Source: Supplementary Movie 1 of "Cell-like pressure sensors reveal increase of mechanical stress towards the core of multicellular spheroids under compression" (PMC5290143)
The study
The authors make soft, elastic polyacrylamide microbeads of known stiffness, intended as local pressure sensors in three-dimensional cell cultures used as tumour models, and ask how an external compressive stress is distributed in such tissue.

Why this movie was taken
It documents the preparation step in which beads and cells are put together; no compression is described for it. Fibronectin-coated beads were added to a suspension of cells. In the paper's protocol the mix is seeded on an agarose cushion in a 96-well plate and briefly centrifuged. The cells are most likely CT26 mouse colon carcinoma, the line used in the main text, but the caption does not name them. Single panel, transmitted light in greyscale, no fluorescent marker visible. Black arrowheads mark beads. The printed clock is in hours:minutes, from 00:00 to 13:45; 56 frames, so about 15 min apart if evenly spaced. Scale bar 200 µm.

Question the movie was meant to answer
What happens to the cells and to the beads during the first hours after they are seeded together, and where are the beads relative to the cells over time?

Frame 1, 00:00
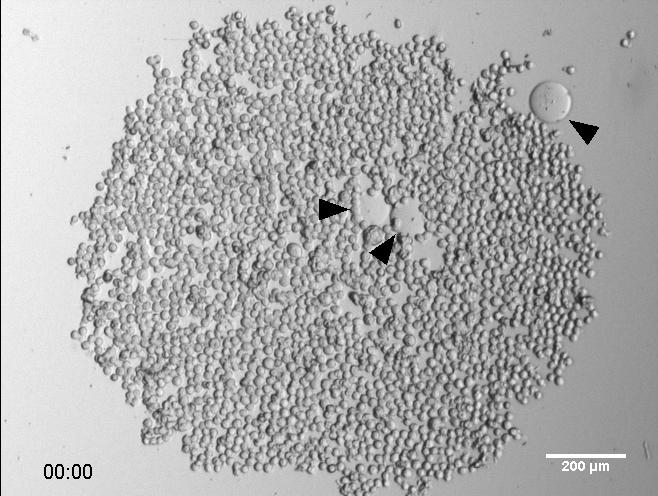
These are tumour cells, probably CT26 colon carcinoma, settled with soft polyacrylamide beads on agarose, a gel that cells cannot grip. With no substrate to spread on, such cells in other cultures hold on to one another: adhesion molecules join neighbouring membranes, actomyosin tension enlarges and tightens the contacts, and a loose layer pulls itself into a spheroid. E-cadherin is the usual link in several epithelial lines (PMC6361217), but CT26 is reported not to express it (PMC11079191), so another adhesion molecule, or fibronectin cross-linked by integrins (PMC2912296), may do the joining here. The fibronectin coat also gives the beads ligand for the cells' integrins, so the beads could be gripped and carried along rather than excluded. The movie tests whether aggregation takes the beads into the tissue, where they would have to sit to report pressure.

At the start the cells form a loose raft about 1.3 mm across, essentially a crowded single layer. They are still round and individually outlined, with gaps between them and a ragged border, so they are touching but show no sign yet of being a cohesive tissue; settling and the brief spin probably brought them together. Two marked beads lie among the cells near the centre as smooth, cell-free patches, faint because water-rich gel refracts much like medium. The third, about 100 µm wide and several cell diameters across, rests just outside the margin, where only cell capture or traction could bring it in.

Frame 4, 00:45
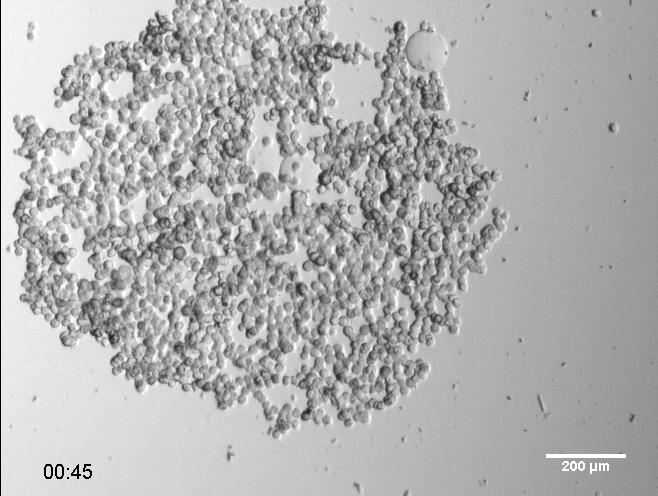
The cells have begun sticking to their neighbours, and the even raft is turning into a network. Over 45 minutes they gather into short chains and dense, darker clumps where some probably pile on top of one another, while cell-free gaps open and widen between them. Local contraction probably explains this: each new contact pulls two cells closer, and because agarose offers little grip, they slide together and leave holes behind. Simple dispersal is less likely, since the raft's width falls slightly, to about 1.2 mm. The whole raft also shifts by roughly 0.2 mm in the field; if the agarose surface is dished, gravity could help crowd the cells, but it would not by itself open holes inside the raft. Most cells remain round and individually outlined, so contacts are early, with little compaction yet.

The outer bead now has cell strands against its side and base, so it has been contacted, perhaps through integrins on its fibronectin. This bead stays about as far from the central pair, so it has not been drawn inward. Gaps have opened around that pair; nearby cells are not yet enclosing them.

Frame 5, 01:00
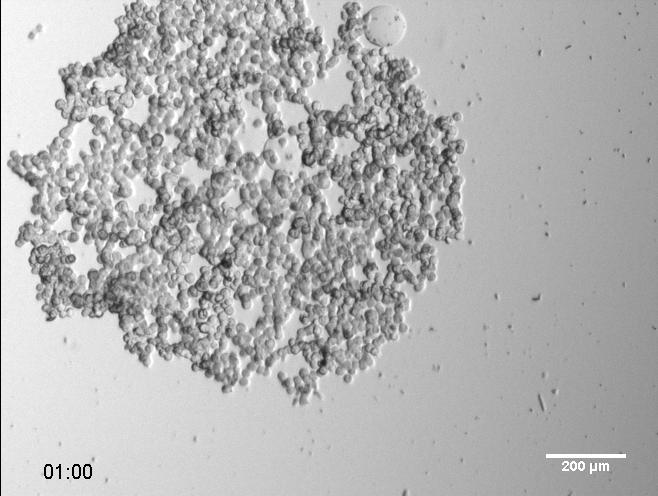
The cells now behave as one connected sheet that is contracting. In 15 minutes the raft narrows from about 1.2 to 1.1 mm, and it also turns by a few degrees, its border tufts and outer bead all swinging the same way. Separate cells would scatter or slide past one another, so adhesions probably already transmit force across the raft. The turning itself may come from medium flow or uneven pull on the slippery agarose.

Within the sheet, cells draw into thicker cords and lobed clumps, and some outlines blur together, as expected if contacts enlarge under actomyosin tension, though overlap in depth would look similar. Many cells are still individually visible, so compaction is incomplete.

The outer bead travels with its attached cells, which suggests a real grip, probably integrin on fibronectin, but it remains at the margin. Near the centre, gaps beside a bead have narrowed and cells lie closer around it, the first hint of enclosure.

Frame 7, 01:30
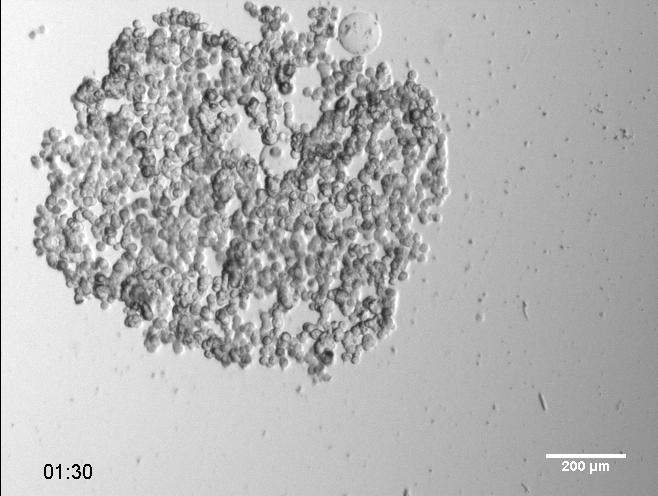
The cell sheet keeps contracting as a unit, narrowing at a fairly steady rate from about 1.14 to 1.05 mm in 30 minutes. Its opposite borders, including a protruding spur and a tail of cells, move inward together, which supports the earlier reading that contacts carry tension across the raft. Inside, cells pack into larger, darker clumps and several gaps shrink, probably as cell-cell contacts widen and cells climb onto one another. Other gaps lengthen beside taut cords, including a slit just inside one margin, so the pull is uneven and some weak contacts probably slide or give way. Most cells are still separately outlined.

The outer bead comes about 40 µm closer to the clearest central bead, roughly in proportion to the shrinkage. Its attached cells are thus carrying it inward with the margin, but they cover only part of its surface. Cells now border the lower side of that central bead closely, while an open gap remains beside it: contact, not yet burial.

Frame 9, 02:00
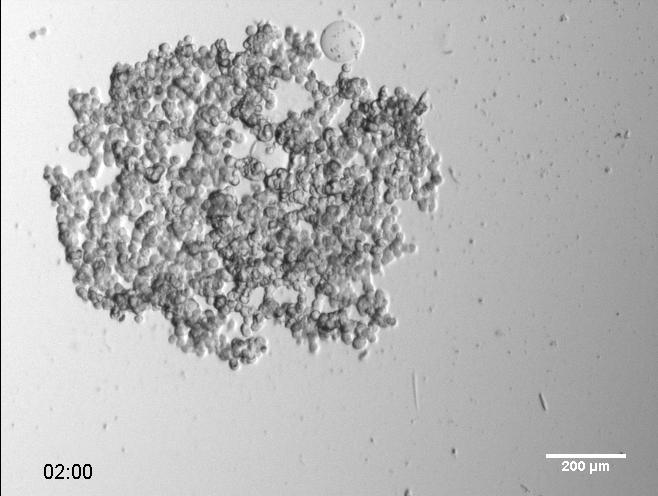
The contracting sheet is now pulling in unevenly and breaking up its own border. It narrows only slightly, from about 1.05 to 1.0 mm, but shortens more across its other axis, by roughly 8%. The cord beside the marginal slit seems to have lost its lower attachment and drawn up into a tuft, closing the slit and leaving a notch. Tension on a young, weak cell-cell contact could exceed its strength, so the freed cells round up with the neighbours they still hold. Elsewhere cords thicken into lobed clumps, but most cells keep their own outlines.

The outer bead comes only about 20 µm closer again to the clearest central bead, with just a few cells visibly touching or nearly touching it, so a small contact may be enough to tow it across slippery agarose. Around that central bead, a cell cluster now overlaps the lower rim, so coverage has begun, though whether cells lie above or below it cannot be told from this view.

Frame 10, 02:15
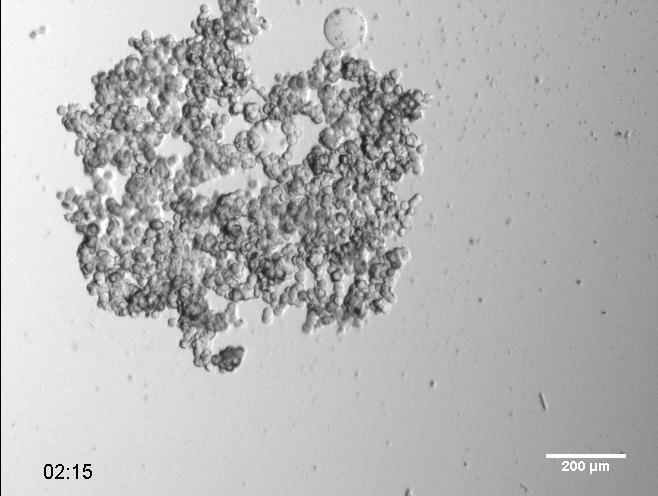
The sheet is now tearing along its weak links as it contracts, so tension is no longer shared evenly. It narrows from about 1.0 to 0.94 mm, yet becomes longer across the other axis: the border tuft beside the outer bead swings away as an arm, leaving a deep notch where a former hole has probably ruptured to the outside. Only a thin strand visibly bridges the base of that notch, and a long slit opens below the clearest central bead. Contracting domains probably pull apart wherever few cells join them, though flow could add to so sudden a shift. At the opposite margin, a lobe gathers into a small, dark clump on a stalk, probably several cells deep and the densest local packing yet.

The outer bead now rests on a cell cluster but comes hardly closer to the central bead, so inward towing has stalled. Around that central bead, cells border much more of the rim, an incomplete collar rather than burial.

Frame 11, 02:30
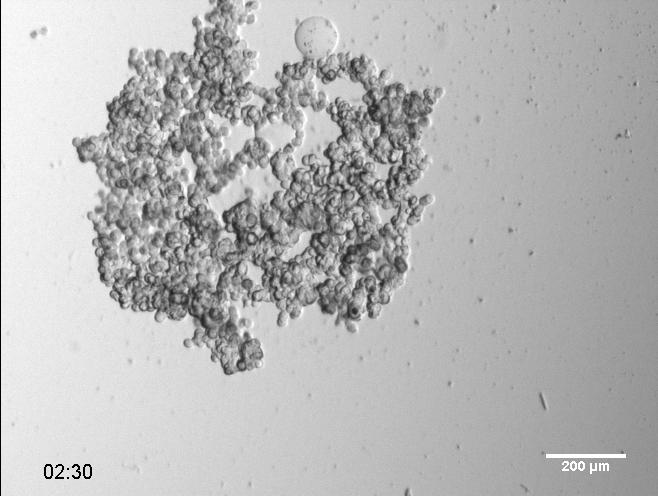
The sheet is now rearranging internally more than shrinking: its overall width hardly changes (about 0.94 to 0.93 mm), while the border tufts, stalked lobe and outer bead all swing the same way by several degrees. Contraction is probably local, with cells reeling in well-connected neighbours and stretching the weaker links. The slit below the clearest central bead broadens into a hole, and another opens beneath the border arch near the outer bead, yet gaps on the opposite side fill in. Weak contacts yielding under tension would explain both, though flow could drive the turning.

The outer bead comes about 80 µm closer to that central bead, its largest step so far and more than the general turning explains, so inward towing has resumed with only its base visibly gripped. Around the central bead, part of the collar thins to a single file of cells and a fine tether, so enclosure is regressing. The stalked clump now shows separate cells, so its earlier darkness was probably overlap rather than lasting compaction.

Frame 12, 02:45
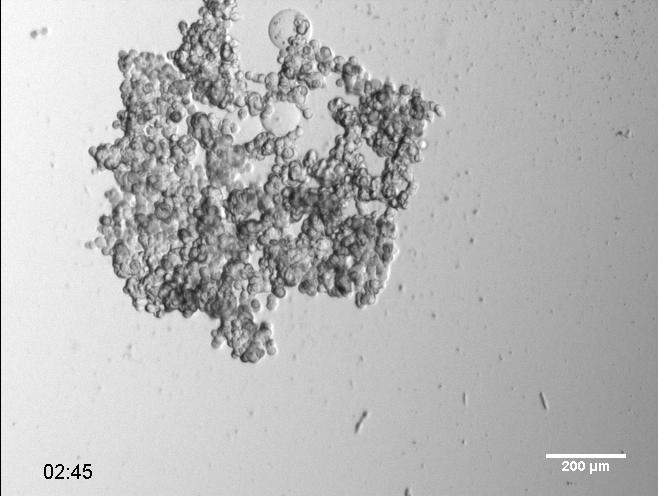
The sheet is contracting as a whole again, and its lower half is consolidating. It narrows from about 0.93 to 0.89 mm, its lower border draws up, and the hole below the clearest central bead largely closes, so the recent opening there was reversible. Cells there crowd into thicker, darker masses, probably by reeling in neighbours and piling up, though many remain distinct. Near the outer bead the network is weaker: the hole under the border arch merges with the gap beside the central bead.

The single file of cells flanking that central bead has broken, leaving short stubs above and below. Probably tension exceeded its few contacts. Cells still hold the bead's upper and lower rims, but its sides are largely open, so the bead bridges two cell groups rather than being enclosed.

The outer bead comes about 25 µm closer to it, and cells now overlap its face. Integrin-mediated climbing onto fibronectin could do this, but so could the bead rolling or slipping beneath them.

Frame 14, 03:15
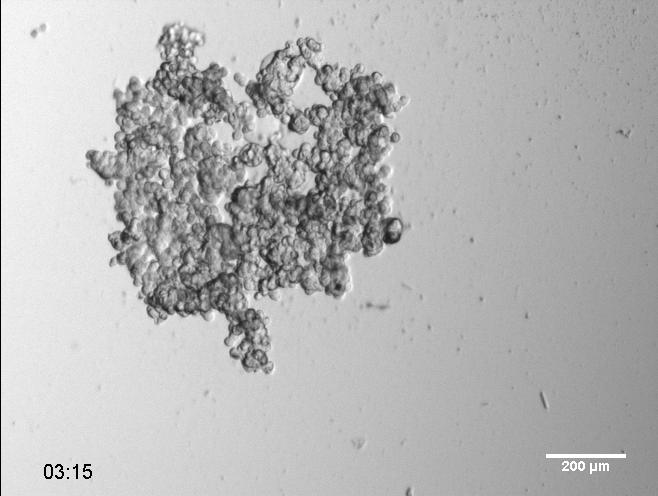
The sheet now takes hold of the outer bead by closing its border around it. The bead comes roughly 70 µm closer to the clearest central bead, and cells overlap nearly all of its face, leaving only a sliver of rim exposed. Covering most of a 100 µm bead in 30 minutes is fast for crawling carcinoma cells, so the connected border was probably hauled over it, or the bead drawn beneath, with integrins perhaps providing grip. This favours the slipping or rolling option over single-cell climbing. Whether cells also wrap the far side cannot be seen.

The sheet narrows from about 0.89 to 0.81 mm. Holes along the margin on the outer bead's side fill in, and cells bridge below that bead, reseparating the hole under the arch from the central gap. The neighbouring arm's tip is blurred, probably lifting off the agarose, while the tail thins.

The central bead still has cells close to several edges, but its face remains mostly bare.

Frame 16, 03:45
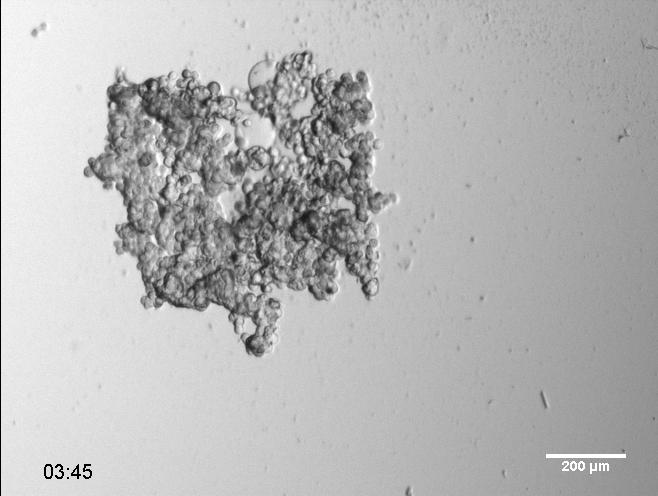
The sheet now draws its projections back into the main mass. It shortens by about 13% across the axis joining arm and tail, from roughly 0.87 to 0.76 mm, but narrows only slightly across the other. The arm with the blurred tip swings down and merges into a dense, dark border, which supports its having lifted off the agarose. Cells there probably fold over their neighbours and then gain new contacts, while the tail is pulled partly in. At the opposite margin, a stalked clump swings against the sheet's side without merging.

Around the clearest central bead, flanking gaps largely fill as cells from both sides close in, rebuilding a near-complete collar, though its face stays mostly bare.

The outer bead comes little closer, and a broad crescent of its face is exposed again. Its near-complete covering at 03:15 was therefore not stable enclosure; the cells probably slid across it or it rolled, so their grip is still loose.

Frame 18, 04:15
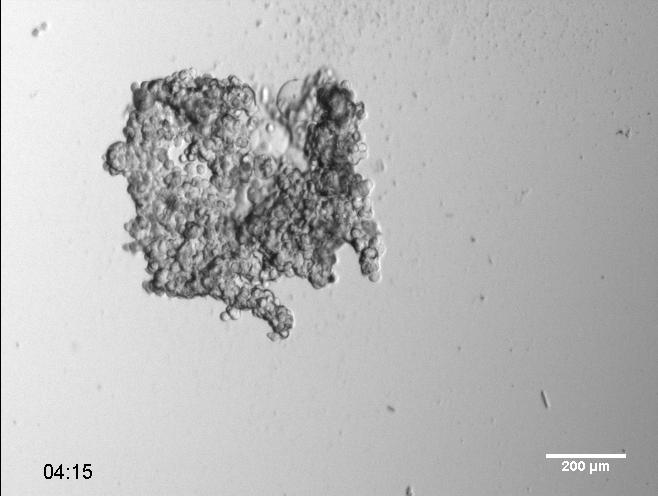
The cell sheet is becoming a thick three-dimensional mass rather than simply a smaller raft. Its main body narrows by about 10%, while the spur beside the outer bead's side and part of the tail are reeled in. Cells along that side crowd into a dark ridge, and the hole between the ridge and the bead closes. Neighbouring cells on the bead are now blurred while the ridge stays sharper, so they probably sit at another height, riding up the bead or folding as contraction buckles a sheet that barely grips the agarose.

Tension is still uneven: a small hole opens in the opposite half and is only partly bridged, and a stalked clump swings away from the sheet's side again, having gained no lasting contact there.

The outer bead shifts along with this border but comes hardly closer to the clearest central bead, and a broad crescent of its face remains bare. Around the central bead, cells hold the lower rim and one side, but the gap toward the ridge persists, so neither bead is enclosed.

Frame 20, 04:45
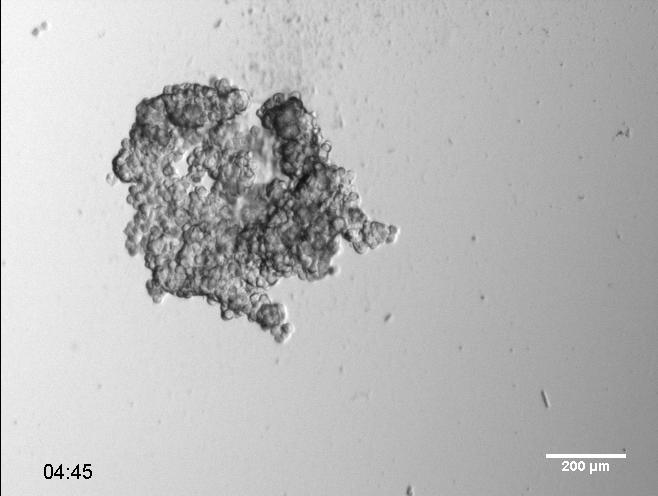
The sheet is now folding its margin around the outer bead. The dark ridge beside that bead swings inward by over 100 µm while the spur farther along the same flank swings outward, so the flank pivots almost as one piece; its cells are now joined well enough to move as a block. The ridge nearly meets the opposite lobe, cutting the notch mouth from about 150 to 20-30 µm. The bead's rim, still visible at 04:30, can no longer be traced. Most likely the bead is drawn into the pocket or covered by the ridge, but with blurred cells there, loss of focus could also hide it, and the earlier re-exposure warns against calling this lasting enclosure.

The lobe across the notch thickens into a rounded, smoother-edged mound and the tail tip gathers into a ball, suggesting local compaction as contacts enlarge under cortical tension. Cells also crowd the central gap, obscuring the bead there. The small hole in the opposite half persists, so tension remains uneven.

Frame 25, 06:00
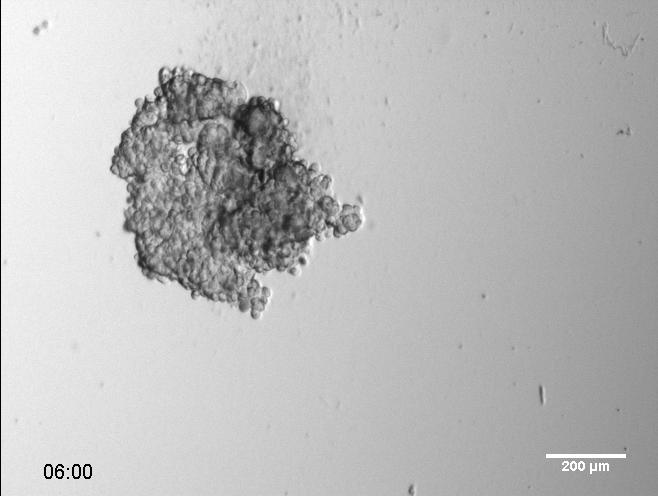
The sheet now seals its fold and becomes a more continuous, thicker mass. The ridge and opposite lobe come into contact across the notch after a brief reopening, and cells fill the pale pocket behind them. New cell-cell contacts probably zip the apposed margins together while actomyosin tension draws them closer. Contraction is steady but uneven: the sheet narrows by about 11-13%, from roughly 0.72 to 0.63 mm, but shortens only about 5% along the other axis. Its spur and tail shorten but still project. The hole in the opposite half is mostly filled by cells entering it, and outlines blend across much of the sheet, consistent with enlarging contacts, though thickness also blurs them.

A rounded body about 80-85 µm across emerges in the former pocket, where two beads were last seen, so it could be a cell-coated bead or a compact cluster. A similar body in the ridge is less likely to be the outer bead: it was already a rounded knob at 04:30, beside that bead's still visible rim, and is probably a dense cell cluster. A thin, smooth arc at the lobe's edge may be an exposed bead rim. Sealing makes bead capture more likely, but no bead can be identified securely, so full enclosure remains unproven.

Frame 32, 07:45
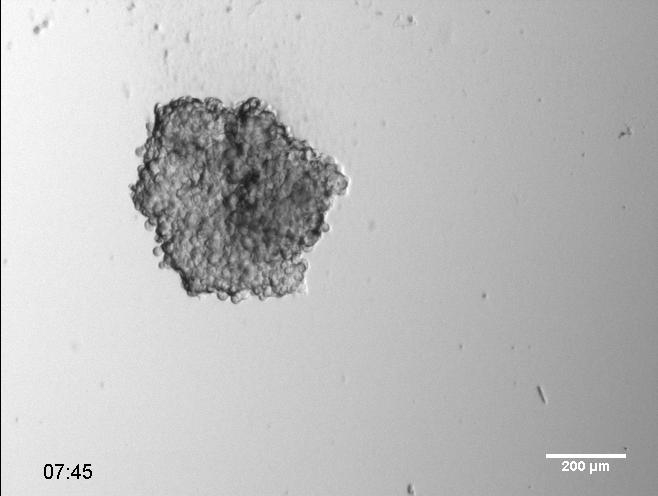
The sheet now completes its change into a single, compact, multilayered aggregate, still angular in outline. It contracts at a fairly steady pace, from about 0.63 to 0.55 mm across one axis and 0.62 to 0.51 mm across the other, drawing in the tail first and then the knob-like spur. Cells close the remaining hole, and at the border the seam between lobe and ridge is reduced to a shallow notch, so the new junction holds instead of reopening. The darker core and smaller footprint fit cells stacking into depth. Probably cell-cell contacts spread while actomyosin tension, no longer interrupted by holes and slits, pulls projections inward like surface tension. From about 06:45 the mass also turns slowly as one piece, by some 15°. Round cells still stud the border and outlines persist, so compaction is unfinished.

The rounded body in the former pocket disappears among cells by about 07:00, while the one in the ridge, probably a cell cluster, stays as a bulge at the margin. The thin arc at the lobe is also lost. If the pocket body was a bead, cells have covered it, but thickness alone could hide such faint gel. No bare bead has been left outside the aggregate, which makes incorporation more likely than exclusion.

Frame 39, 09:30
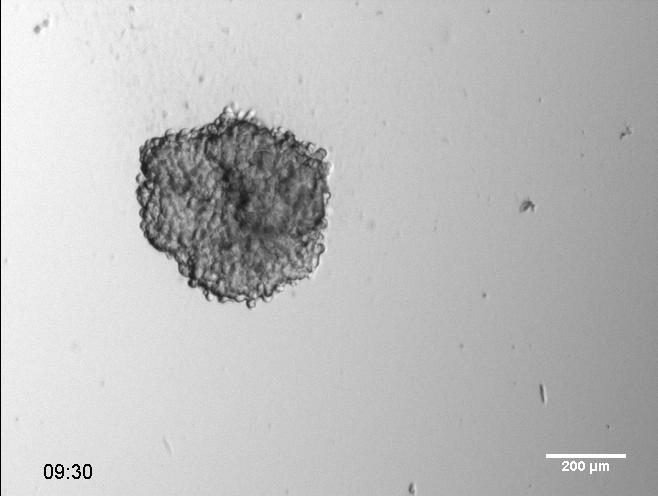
The aggregate is still contracting, but more slowly, while it rounds up and turns as one piece. Its footprint falls by about 11%, against roughly 16% over the preceding interval of equal length, and its longest axis shortens more than its shortest. The whole body turns by about 20°, so the cells are coupled firmly enough to move together; uneven traction on slippery agarose or medium flow could drive this. The remnant of the spur has flattened into the flank by about 09:00, the side notch has filled, and the old seam between lobe and ridge barely indents the border. This fits surface tension from cortical actomyosin and cell-cell adhesion, with cells probably exchanging neighbours to even out the edge.

Internal outlines blend further, especially in the darker, probably thicker half, but a paler half and an angular corner remain, with a crease between the halves. Single round cells still fringe the border, and a small tuft now protrudes near the old seam, so compaction is uneven.

No bare bead is left outside, which keeps incorporation likely without showing the beads' depth.

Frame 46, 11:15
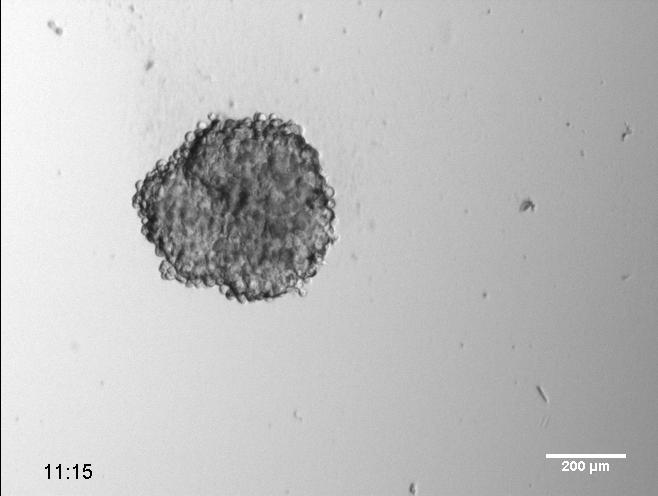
The aggregate keeps turning as one piece while its contraction stalls: its footprint does not change measurably over these 105 minutes. The pale half's corner, the internal crease and the lower notch all swing the same way by a little under 30°, most of it before 10:15, so the cells remain joined firmly enough to move together. Uneven cell traction on slippery agarose or medium flow could drive the turn. The aggregate measures roughly 0.51 by 0.47 mm, with much of the apparent change due to rotation.

Rounding is local: the border tuft is absorbed by about 10:30 and one corner smooths, probably through surface tension. The pale half, however, briefly sharpens to a point and then blunts, and remains a broad lobe. A clear crease still separates it from the darker, probably thicker mass, so the fold's margins joined without fully merging. Round cells still stud the edge, so surface compaction is incomplete.

No bare bead emerges outside, so incorporation remains likely, but none can be located within.

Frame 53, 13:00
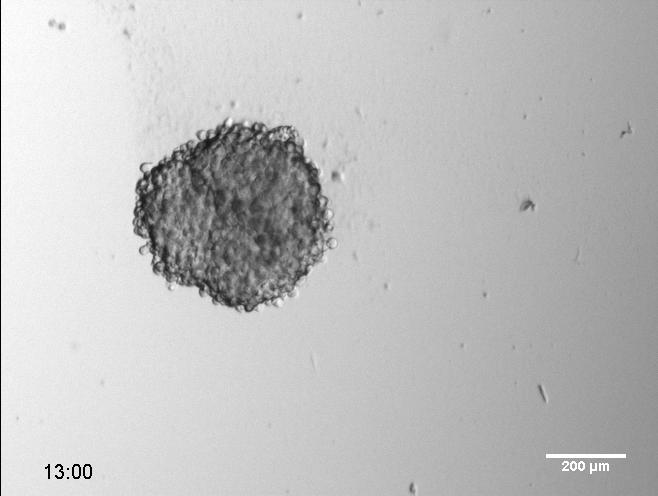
The aggregate has stopped contracting and is only smoothing its outline and shifting as a loose body. It still measures about 0.51 by 0.48 mm, within measurement error of its size at 11:15. Its earlier turning does not simply fade: after moving about 50 µm between 11:45 and 12:00, it turns back the other way by roughly 13° by 12:30. A cohesive mass not anchored to the agarose would do this, and so abrupt a reversal suggests medium flow or a disturbance more than steady cell traction. Cells are probably packed closely enough that neighbouring contacts resist further inward pull, so surface tension can reshape the edge but reduces the footprint little.

The pale half keeps its point until about 12:00, then blunts to a broad, flattened flank by 12:30. The lower notch beside it also becomes much shallower. Cells probably slide past neighbours to even out the curved margin. The internal crease fades and sharpens but persists at 13:00, so the folded halves remain incompletely merged. Rounded cells still stud the border and an angular corner remains, meaning this is a cohesive but immature spheroid.

No bare bead is expelled, so the beads have probably stayed with the tissue, but the opaque mass shows neither their depth nor whether cells surround them completely.

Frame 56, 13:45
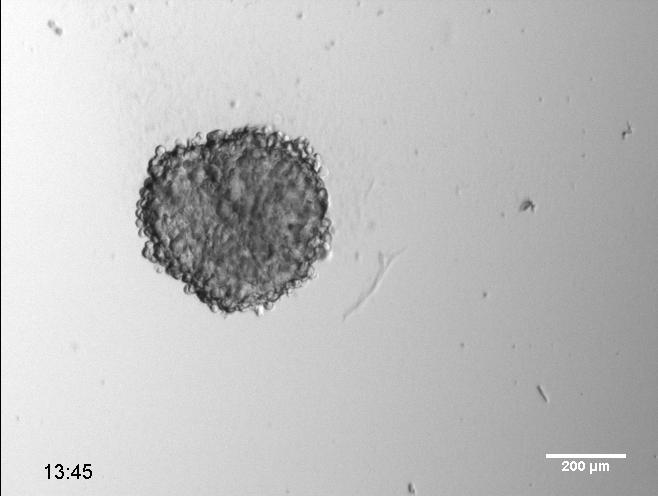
The aggregate is now blending its two folded halves without further contraction. It measures about 0.49 by 0.47 mm, the same footprint as at 13:00 within error. The whole mass turns by about 14° more in the direction it took after 12:00, carrying its internal marks with it. The crease sharpens at 13:15, shifts to a more diagonal course at 13:30, partly beyond what the turn explains, and is hard to trace by 13:45, while the contrast between the paler and darker halves evens out. Cells are probably extending contacts across the old fold and intermixing or redistributing in depth. Because the crease has faded and returned before, complete fusion is not proven.

At the border, a ragged corner on the darker half, well away from the crease, rounds off and a protruding cell on that flank is no longer distinct, consistent with surface tension. Rounded cells still stud the edge, so this remains an immature spheroid.

A pale internal patch about 40 by 65 µm appears, but cannot be identified as a bead. With no bare bead left outside, the cells have most likely gathered the beads into the aggregate; their depth and full enclosure remain unproven.

